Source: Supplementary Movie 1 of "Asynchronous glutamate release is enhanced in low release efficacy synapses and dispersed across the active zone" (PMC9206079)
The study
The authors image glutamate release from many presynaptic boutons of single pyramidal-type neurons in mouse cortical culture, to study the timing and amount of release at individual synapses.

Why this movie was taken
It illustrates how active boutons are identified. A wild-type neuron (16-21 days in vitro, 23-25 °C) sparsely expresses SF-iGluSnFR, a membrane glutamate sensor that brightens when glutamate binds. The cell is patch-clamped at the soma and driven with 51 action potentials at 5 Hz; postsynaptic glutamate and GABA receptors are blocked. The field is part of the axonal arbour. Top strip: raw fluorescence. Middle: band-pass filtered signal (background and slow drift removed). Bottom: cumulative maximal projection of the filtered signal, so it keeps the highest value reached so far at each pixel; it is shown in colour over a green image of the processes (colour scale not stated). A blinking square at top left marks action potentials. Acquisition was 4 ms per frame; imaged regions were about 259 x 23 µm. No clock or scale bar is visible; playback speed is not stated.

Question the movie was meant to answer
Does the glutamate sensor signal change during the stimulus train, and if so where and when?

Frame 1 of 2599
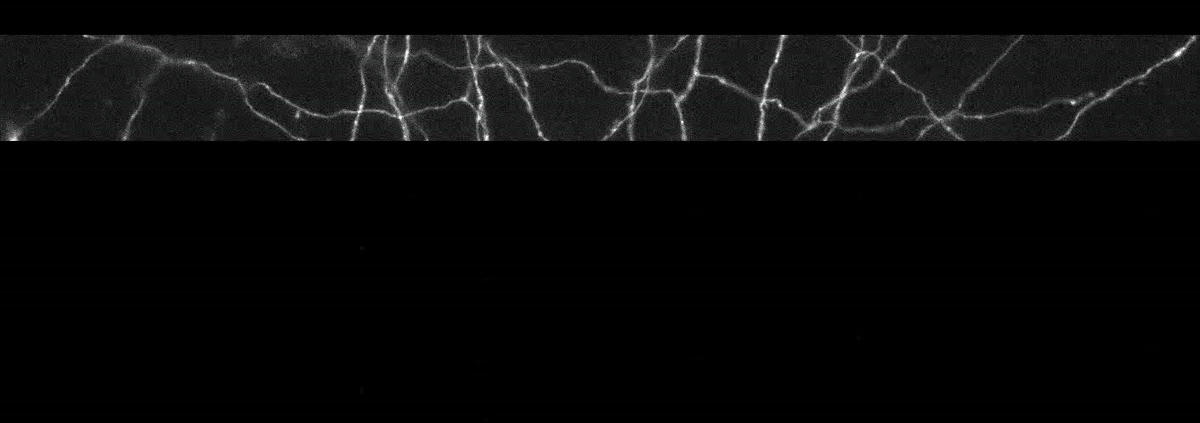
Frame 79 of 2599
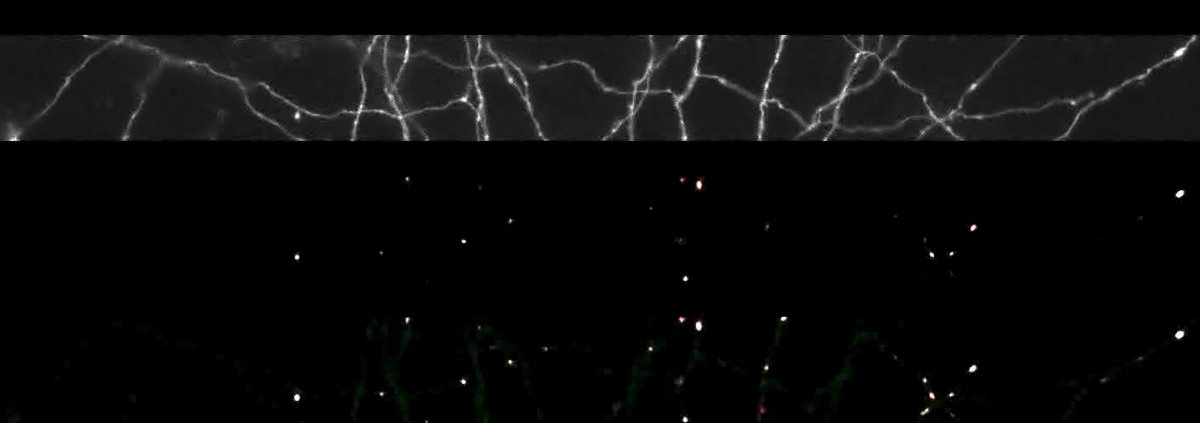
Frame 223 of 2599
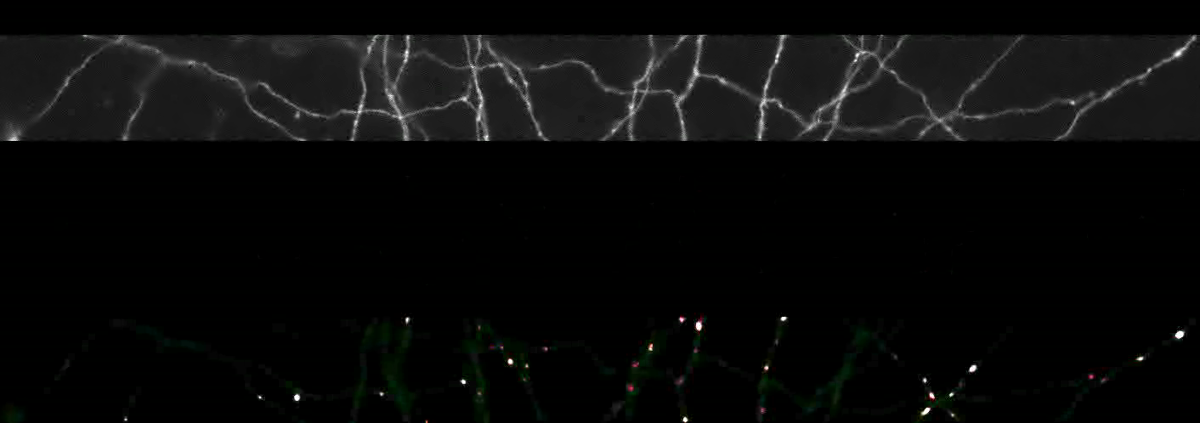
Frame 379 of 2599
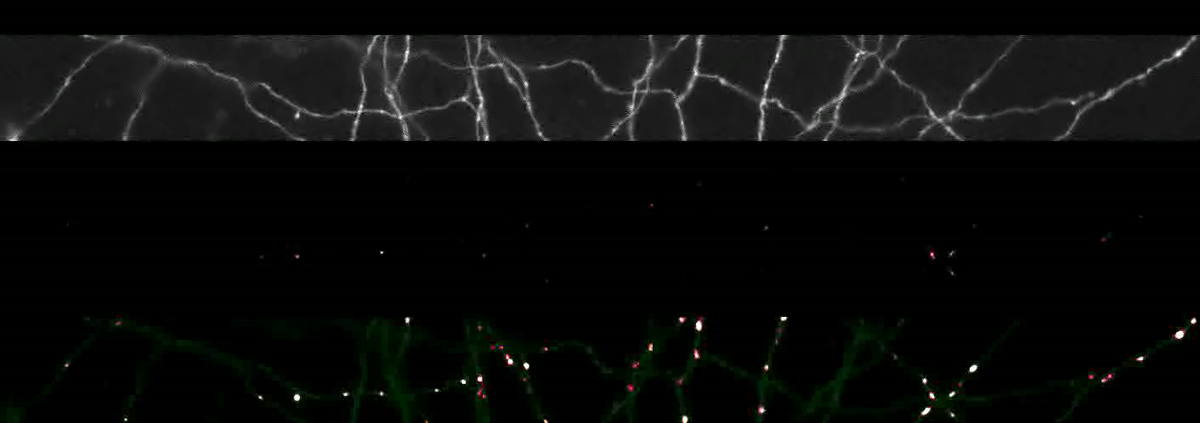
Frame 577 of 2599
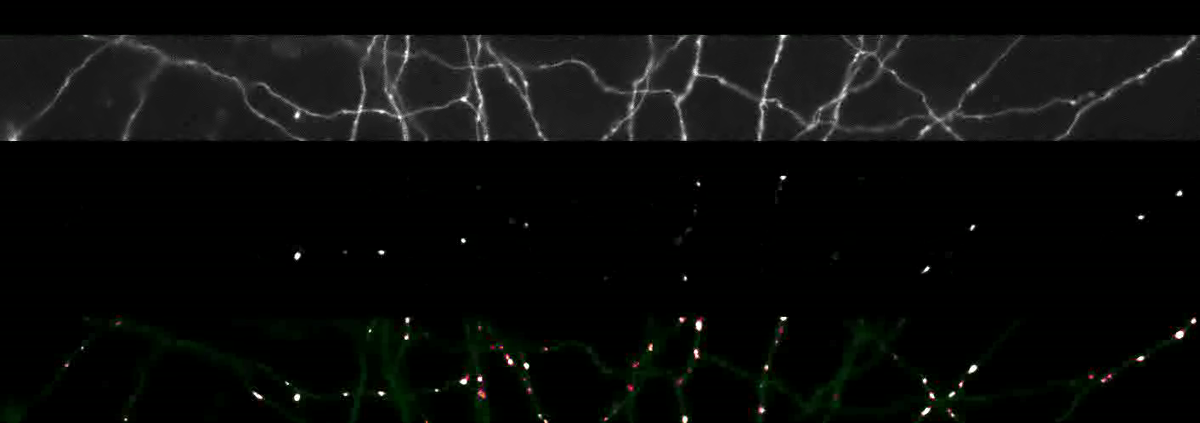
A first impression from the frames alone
A strong bouton lights up to 16 ms after its neighbours in the same wave. At frame 75 about eleven boutons already respond to spike 2, including two on the same thin branch, but the far-junction bouton is dark in the filtered strip. Four frames later it is among the brightest. A second site, at the branch crossing, also appears only at 79. The lag is therefore more than 0 and at most about 16 ms, which is long for conduction over a few tens of micrometres of axon. Candidates are a delayed (desynchronised) fusion inside the ordinary wave, a second fusion added to a first that was too small to see, or a local conduction delay. The notes treated each wave as near-synchronous and counted delayed release only from 60 ms on, so events at 5-40 ms would have been missed. This hidden class bears directly on release timing.

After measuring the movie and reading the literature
Two late boutons: different, ordinary reasons for delay
Two synapses of one neuron really do light up a few camera frames after their neighbours on one spike; one was late on all 11 early-sampled spikes but still counted as prompt by the authors, and the other was late only occasionally, as the paper's delayed-release measurements already cover.

What could not be tested comes first. Only every fifth frame was available and the full-rate file was refused. There is no second axonal movie, and no axon was traced. Causes below are inferred.

The late boutons themselves are real. Around the second spike, a far-junction bouton and one at the branch crossing are dark at file frame 76 and bright at 81, while neighbours are already bright. The raw strip shows the same order at both sites; the cumulative strip confirms it at the crossing.

Is the lag fixed or variable? The spike period, about 49.6 frames, slides against the five-frame sampling, so repeated spikes give finer timing. The two sites then separate.

The crossing bouton was dark in 11 of 11 responses sampled before about 3.6 frames and bright in 16 of 16 sampled later. Two aligned boutons also lag; the three were dark-first in 12 of 19 mid-phase responses against 8 of 96 elsewhere. Several results weaken a branch-specific reading. The grouping was chosen after seeing the data, two boutons on another arm have overlapping lags, and without the founding bouton the local contrast is 19/26 against 3/11, p=0.025. At published velocities a 4-5 ms lag also needs a long extra path. Later spike arrival is still the simplest cause, with slow local release not excluded.

The paper settles how this event is classed. The site is its Bouton 2: arrow position and response pattern agree, though the movie display hides many small responses that Fig. 1e marks. Its second-spike event is blue: synchronous, under 10 ms. The text expects synchronous onset 2-6 ms late through conduction, and a reviewer queried the border.

The far-junction bouton differs. It was lit by 1.8-2.6 frames on several spikes, but was clearly late on 2 of 27 listed responses, spikes 2 and 29. That excludes a fixed delay and fits occasional late fusion. Whether the spike-2 event passed 10 ms is unknown, because its onset is bracketed only between two decoded frames and I found no published trace of it.

Either way the class is measured in the paper: Fig. 2a plots release in 4 ms frames out to 200 ms. The "hidden" 5-40 ms class was missing from the first reader's notes, not from the study.

What is left is a possible shared lag in three boutons of one neuron, near a crossing whose arms are not cleanly separated. Axonal delays and their precision are known from electrode arrays. I score it low.

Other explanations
Compression or middle-strip filter artefact (about 3%): raw strip agrees at both sites; cumulative strip agrees at the crossing. For the far bouton the cumulative strip was already high from spike 1, so it is less informative there.
Display floor hiding weak responses (about 10%): other boutons are dark-first in 13/52 at amplitude 12-25, 8/42 at 25-50, 0/19 at 50-90 and 7/49 at 90-256; the 90-256 group includes the two aligned late boutons. It cannot easily explain the crossing's 7 of 7 in this window, or a raw signal that is flat at 76.
Rolling shutter (about 3%): below one 4 ms frame and row-dependent; x761,y269 lags 0.1 while x927,y269 on the same row lags 1.3.
Second fusion added to an unseen first (about 5% for the far bouton): no raw rise at 76 (162 against 173), but not resolvable between decoded frames.
Local slow release at the crossing boutons rather than conduction (about 25%): not excluded; needs calcium or voltage imaging.

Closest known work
Nearest: PMC9206079 (opened), the source: same cell, same movie, single-bouton timing, with conduction spread stated; no branch-wise latency seen in what I read.
PMC8452306 (opened): iGluSnFR at single hippocampal boutons with a 10 ms cutoff; field stimulation, 10 ms frames.
PMC5633342 (opened): cortical-culture axons, about 0.7 m/s, about 0.1 ms jitter per mm; electrical, no release measured. Fits a fixed rather than jittering conduction lag.
PMC7612575 (opened): branch velocities about 0.37-0.39 m/s, branch lengths about 0.5 mm. At that speed a 4-5 ms lag needs roughly 1.5-2 mm of extra path or a slow segment (inference), which counts against simple conduction.
Left as new: only a possible release lag shared by three boutons in one neuron.

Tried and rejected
Opening the main file at full frame rate was refused, so onsets could not be fitted at 4 ms. Compression/filter artefact, amplitude threshold and rolling shutter were tested and do not explain the main result. A single shared cause for both sites was rejected. A clean separation between branches was not achieved: confidence intervals overlap at the crossing. Six literature searches showed no per-branch release latency map among the titles and openings returned.

